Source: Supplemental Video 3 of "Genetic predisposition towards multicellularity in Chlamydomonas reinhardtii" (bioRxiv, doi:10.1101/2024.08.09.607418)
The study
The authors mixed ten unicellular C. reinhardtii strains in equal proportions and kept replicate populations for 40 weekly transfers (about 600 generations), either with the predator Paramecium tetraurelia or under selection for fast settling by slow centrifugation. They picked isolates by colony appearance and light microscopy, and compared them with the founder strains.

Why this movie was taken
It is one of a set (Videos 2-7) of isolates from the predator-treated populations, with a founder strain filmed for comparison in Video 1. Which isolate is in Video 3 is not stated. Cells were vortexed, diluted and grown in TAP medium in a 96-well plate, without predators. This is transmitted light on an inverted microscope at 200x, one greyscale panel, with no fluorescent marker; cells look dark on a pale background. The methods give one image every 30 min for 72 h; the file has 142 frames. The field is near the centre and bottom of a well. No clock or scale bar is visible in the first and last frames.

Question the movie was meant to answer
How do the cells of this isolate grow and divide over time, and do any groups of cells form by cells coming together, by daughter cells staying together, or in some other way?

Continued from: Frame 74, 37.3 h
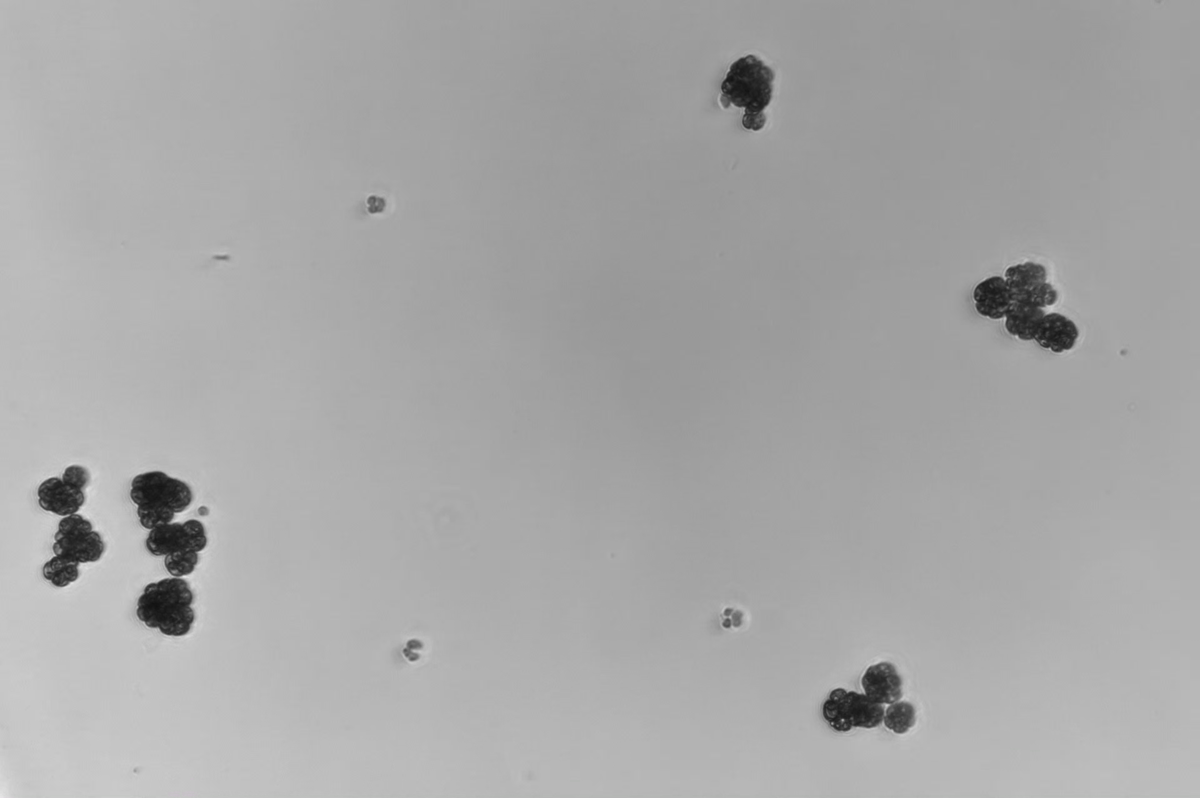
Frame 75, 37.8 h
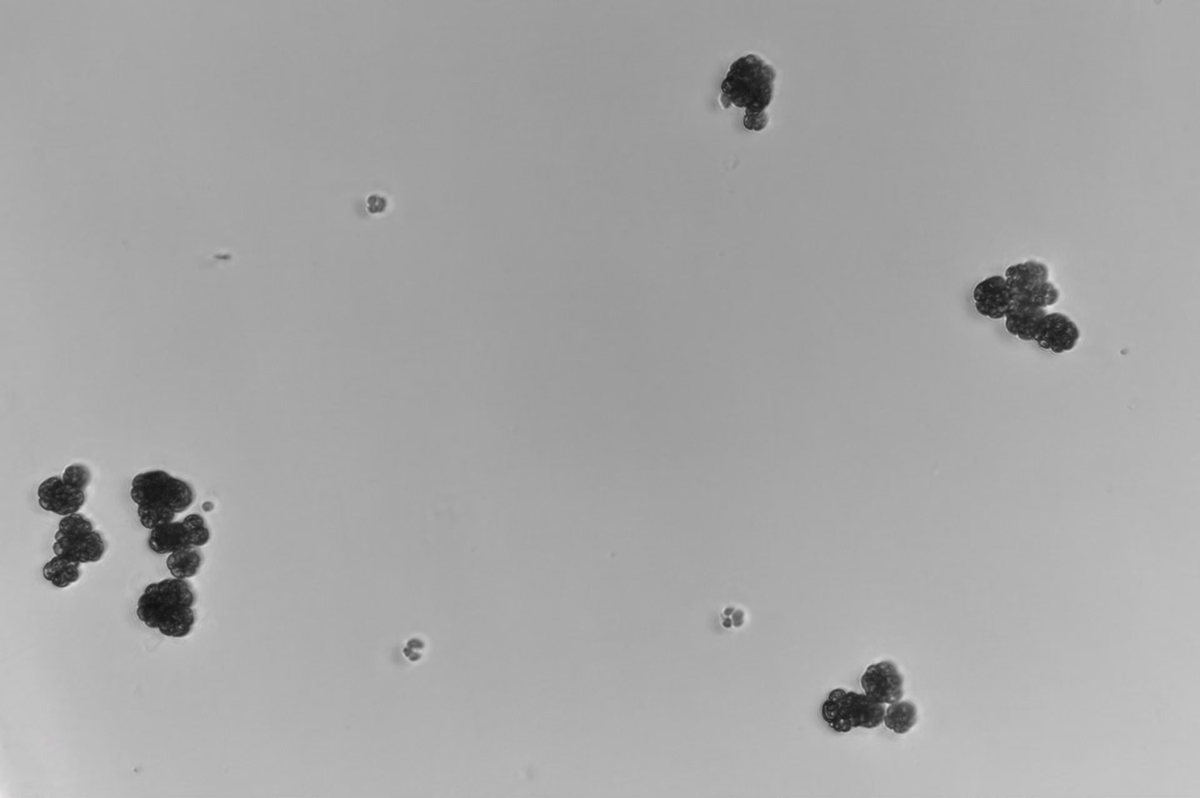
The cluster beside the faint disc has opened further, in one step. At 37.3 h its lower packet was still pressed broadly against the main body. Half an hour later that packet is a rounded group meeting the body at a narrow neck, and the lobe next to the disc also stands out more. Two lobes shifting together within 30 min is too fast for growth alone. More likely, pressure from the enlarging cells was released as a retained mother wall split or slipped, though the packet could simply have rolled. The disc moves outward with the adjacent lobe, supporting passive pushing.

The packet still touches its parent, but contact alone cannot prove attachment. It also now lies almost against the lowest cluster, so any later contact there would come from crowding between separate clusters rather than from cells swimming together. The other healthy clusters essentially hold their shape, and the pale groups remain inert.

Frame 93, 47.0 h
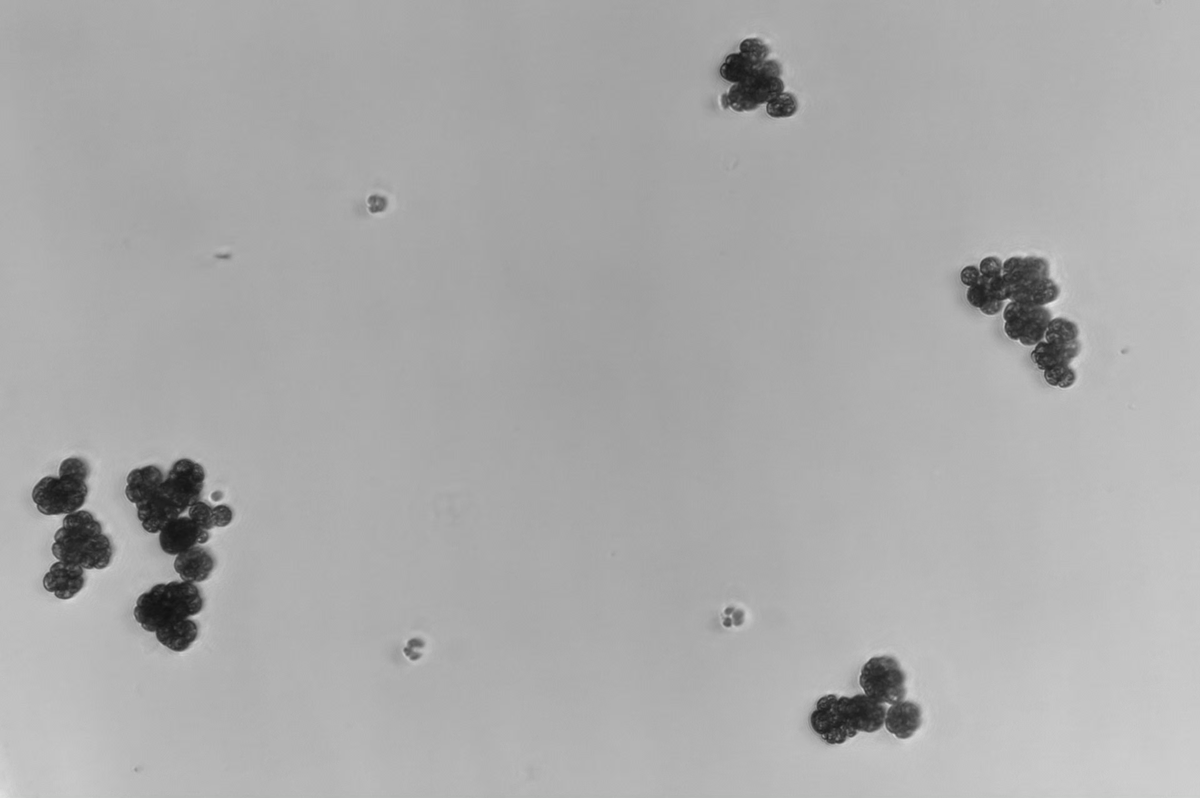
The clusters are repeating partial hatching at a finer scale: packets are themselves opening into smaller attached lobes. In the right-hand cluster, the packet that swung out at 35.7 h has lengthened into a short chain by about 39 h. Its opposite packet stays round until about 43.4 h, raises a lobe by 44.4 h, then between 46.0 and 46.5 h opens in one step into several small rounded units at its outer edge. The top cluster's lower packet shifts outward, and its compact body separates into lobes at about 42-45 h. Beside the disc, the main body splits from about 42 h, and small units later protrude from the side lobe.

Probably each round of division leaves its own retained wall, so successive generations sit in nested packets that give way at different times. Growth continues alongside, as the lower-right cluster's outer packet enlarges while staying round. The crowded packet near the lowest cluster remains distinct. No packet clearly drifts free and nothing joins, still favouring clonal growth, and the pale groups remain inert.

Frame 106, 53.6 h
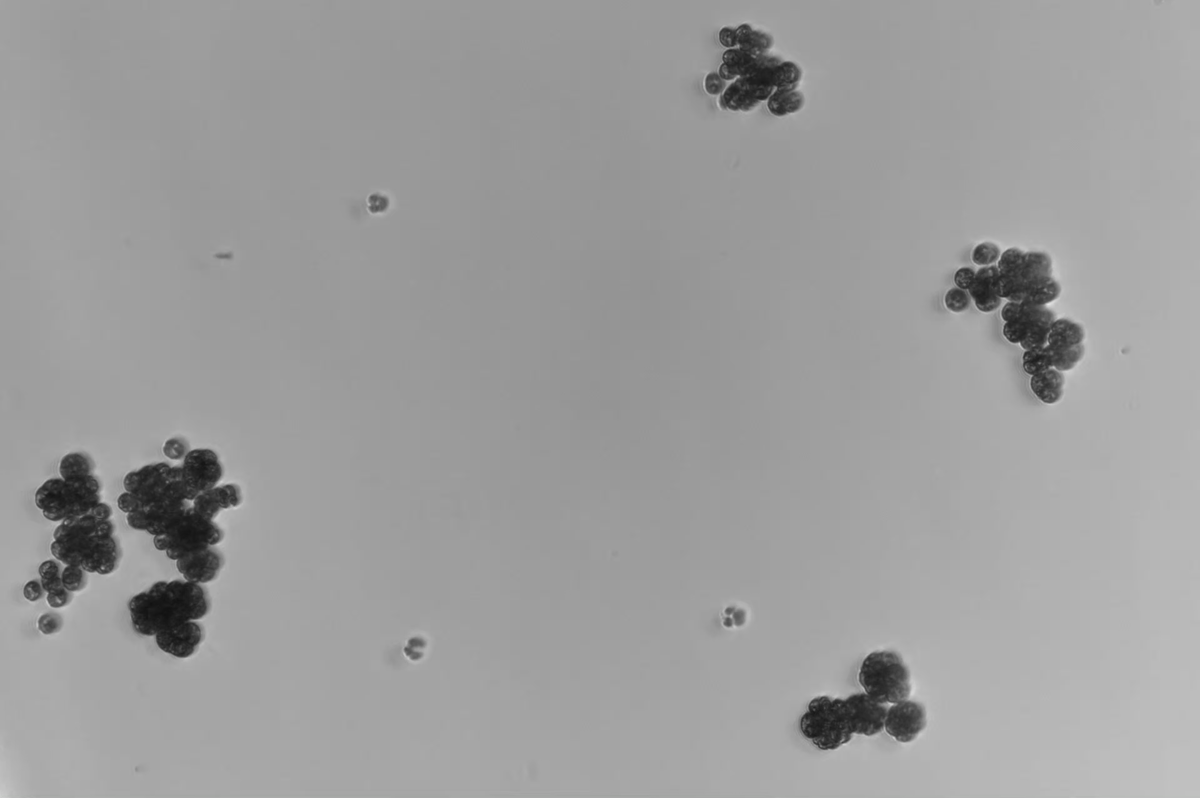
The clusters have gone from opening into packets to shedding small units from their edges, so separation of sisters is incomplete rather than absent. In the cluster below the trio, the lowest packet is compact until 48.0 h, pushes out one rounded unit at 48.5 h, and by 50.0 h is a loose group with one unit clear of the rest. That unit moves slightly farther by 51.1 h and then stays, and another moves outward by 53.6 h. A unit emerges from the cluster beside the disc at 49 h and later shows a gap, while the right-hand and top clusters also spread small units outward.

One outer unit shows what such a body does next. Beside the disc, a smooth round unit gains a seam at 47.5 h, a deep notch at 48.0-48.5 h and several lobes by 49 h. It was therefore probably a single cell, and its daughters are still joined at 53.6 h. Retention begins again with each new division.

The shed units stay close to their parents instead of swimming off, so they either lack working flagella or remain tethered by transparent matrix. New units now bridge the trio's cluster and its lower neighbour, but this contact comes from expansion and crowding. The lower-right cluster keeps its rounded packets, and the pale groups remain inert.

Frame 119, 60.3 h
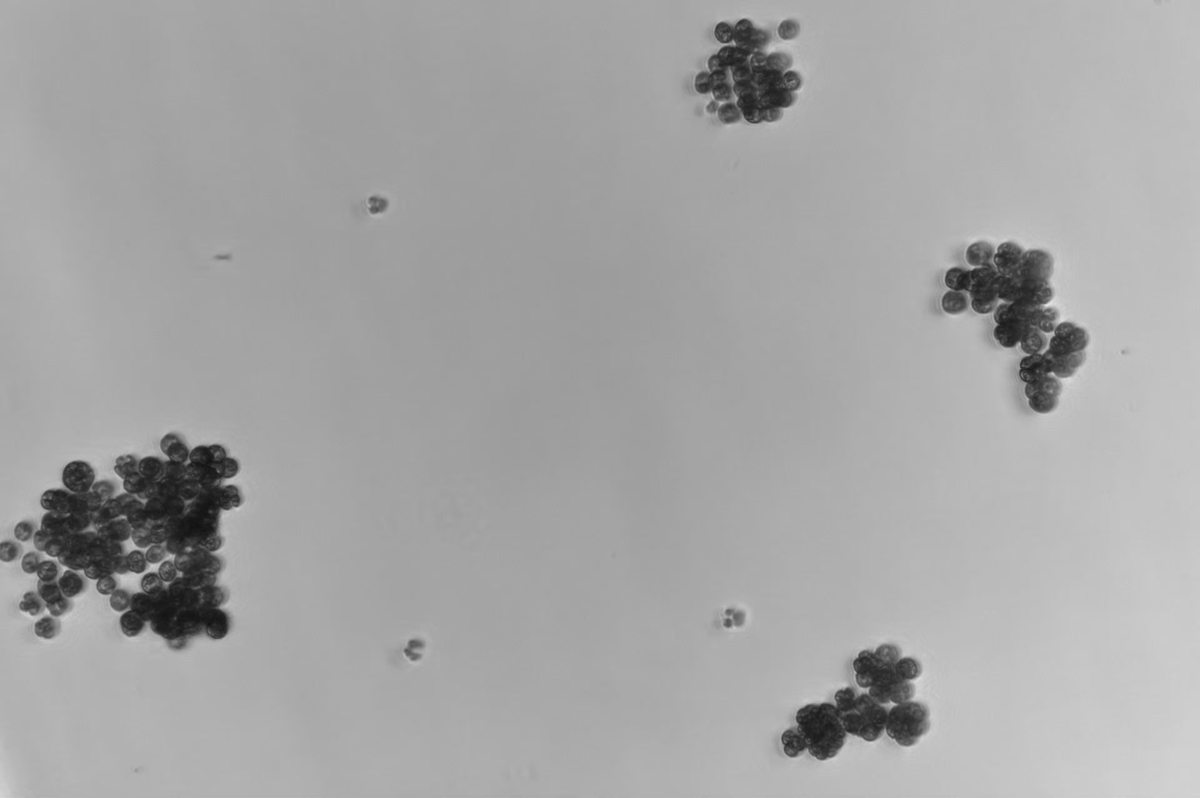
The clusters are breaking up along inner packet boundaries, yet their cells still do not disperse. The trio's cluster and its lower neighbour loosen first, around 54.6 h. The lower-right cluster's upper packet follows by 55.7 h, the lowest packet of the lowest left-hand cluster at 56.2 h, and the top cluster between 58.2 and 59.2 h. Smooth packets become loose heaps within an hour or less, too fast for growth alone, so retained walls probably ruptured or were digested late. Two large round packets, one atop the trio's cluster and one in the lower-right cluster, remain closed.

Small units at the edges divide without dispersing. Below the trio's neighbour, one that stood clear splits at about 58.7 h into a lobed cluster of daughters, and the next has followed by 60.3 h. In the lower-right cluster, a smooth body bulges out at 57.7 h and is two-lobed by 58.7 h.

Some units come to lie clear within one interval, such as one beside the top cluster at 59.2 h, which then stays. A wall bursting, slipping or a very short swim could do this. The left-hand clusters have spread into one nearly continuous mass at the field's edge. Their expanding edges met, so cells from separate clusters touch; whether they adhere is unknown. The right-hand cluster loosens only slightly, and the pale groups remain inert.

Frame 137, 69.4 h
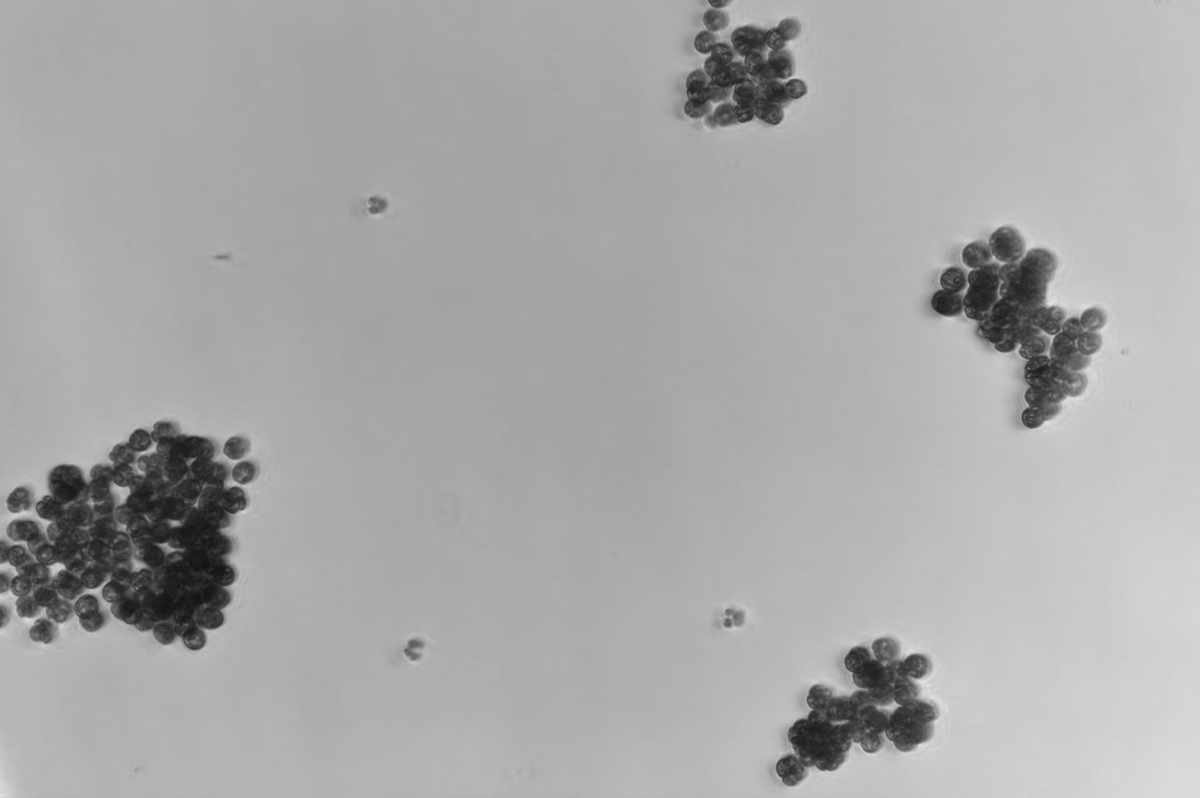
The clusters keep fragmenting into smaller units that grow where they lie, so late separation still does not produce dispersal. The right-hand cluster, which had barely loosened before, opens its lower packets into a loose string of units by about 65 h, while several units at its upper edge enlarge and darken. The lower-right cluster's large smooth packet puts out a small unit at its rim by 62.3 h and slowly turns knobbly. Division within the packet or opening of its wall could each do this. The matching packet atop the trio's cluster darkens but stays closed, again showing packet-by-packet timing.

Two units stand apart from the left-hand mass from about 66 h and hold position for three hours, which a freely swimming cell would not do. The lobed units below the mass, which were seen dividing at about 59-60 h, remain lobed and joined at 69.4 h, so their daughters have been retained for some nine hours even outside the crowd.

The left-hand clusters closed their remaining gap by about 63-65 h as crowded cells shifted and expanded. A lobed unit appears beside the mass at 64.3 h, close to the field's edge, so its origin was not seen; no cell arrives across the open field. The pale groups remain inert.

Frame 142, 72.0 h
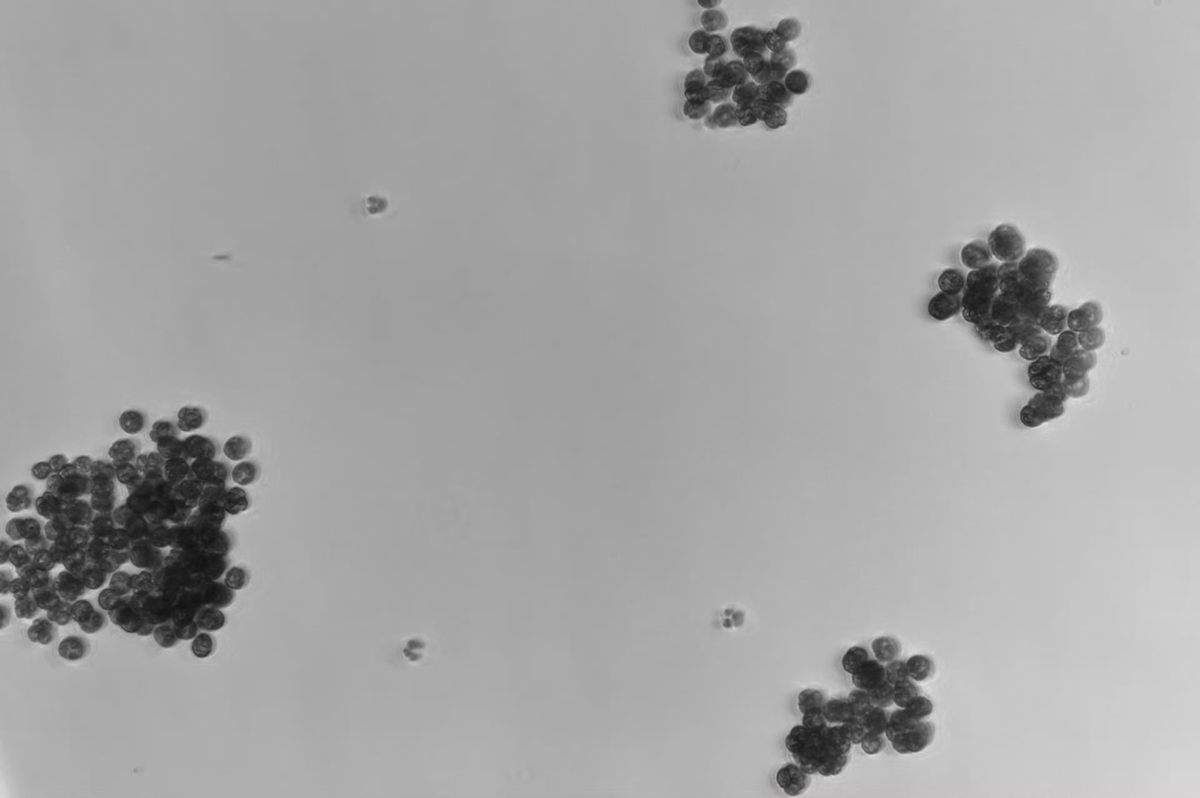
The last large closed packet in the left-hand mass has opened, so late hatching continues to the end of the movie. The packet atop the trio's cluster is a single dark, round body until 70.0 h, breaks up by 70.5 h, and is a low heap of small rounded units by 71.0 h. It began as the trio's one late cell, first seen cleaving at about 29 h, so its descendants were held together for about 41 h and then let go within an hour. That speed suggests a retained wall rupturing around daughters already formed.

Single units also step outward from the mass, at its upper edge by 70.5 h, its lower edge by 71.5 h, and its upper edge again at 72.0 h, where the unit is lobed and probably holds undispersed daughters. The first two stay put in the few frames left, so slipping or pushing explains them better than sustained swimming. The lower-right cluster's smooth packet separates slightly further into lobes.

The top, right-hand and lower-right clusters now cover about 13 to 14 times their area at 2 h, partly by spreading, with no arrival seen across the open field. Groups enlarged by daughters staying together and separating late and incompletely. The left-hand mass alone combines several clusters, through crowding. The pale groups never grew.

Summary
Chlamydomonas cells grow, then divide several times inside the mother wall and normally hatch as swimmers. In this isolate, division continues while separation is late and incomplete. The healthy cells began mostly as clusters of a few cells. The first cleavage appeared by 1.0 h and persisted, a second cell followed at about 2 h, and the right-hand cluster's largest cell subdivided in place at 4.1-5.1 h. By 15.8 h nearly all healthy clusters had divided and kept their daughters. One cell of the loose trio grew for about 28 h before its first cleavage. From about 20 h, growing clusters opened into packets that stayed in contact, often in sudden steps, as in the right-hand cluster at 35.2-35.7 h. Retained walls probably yielded under pressure from enlarging cells. From about 48 h, packets broke into smaller rounded units, which stayed nearby, and some of these divided and kept their own daughters. By 65 h the left-hand clusters had crowded into one mass, and its last large closed packet opened at about 70.5 h. Three pale groups never grew.

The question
The movie answers the question partly, but is clear on how groups enlarge here: daughters stay together after division. Individual cells can be followed through it. The trio's upper cell cleaved at about 29 h and its progeny stayed in one round packet until 70.0 h; the lower-right cluster's outer cell divided at about 10-11 h and stayed together as a packet; and edge units that divided at about 59-60 h were still joined at the end. Three clusters grew to about 13-14 times their area at 2 h, partly by spreading, and no free cell appears in the open field in any frame, whereas in the founder movie single cells keep turning up there. The left-hand mass is an exception in ancestry, since expanding neighbours came into contact; adhesion between them is not shown, and it runs out of the field. The movie cannot reveal how the starting clusters formed, what holds cells together, or whether aggregation occurs at higher density.

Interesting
First, tight packets loosen mostly after about 48 h, each on its own schedule and often within an hour. Hatching enzyme may be weak or slow, or the wall resistant. I am moderately confident of late wall opening, but not of its cause. Lectin staining of walls, added hatching enzyme and swapping in founder-conditioned medium would separate these.

Second, late hatching and immobility could share one cause. The hatching enzyme is carried on daughter flagella, and a mutant whose daughters lack flagella before hatching forms unhatched clumps that open late, perhaps by mechanical disruption [PMC5607191]. Here, separated units hold position for hours, such as the pair beside the left-hand mass from about 66 h. Matrix is the main alternative; both retained walls and matrix occurred in isolates from an earlier predation experiment [PMC6382799]. This is a guess, since flagella are not visible, and images every 30 min would miss a very short swim. High-speed imaging, flagellar tubulin staining and gentle flow would test it.

Third, the pale groups kept their few members together for 72 h without growing. If dead, they suggest that cohesion is passive and that sister cells can share one fate. This is tentative, because settled cells could simply lie still. A viability dye, chlorophyll fluorescence and gentle flow would test it.

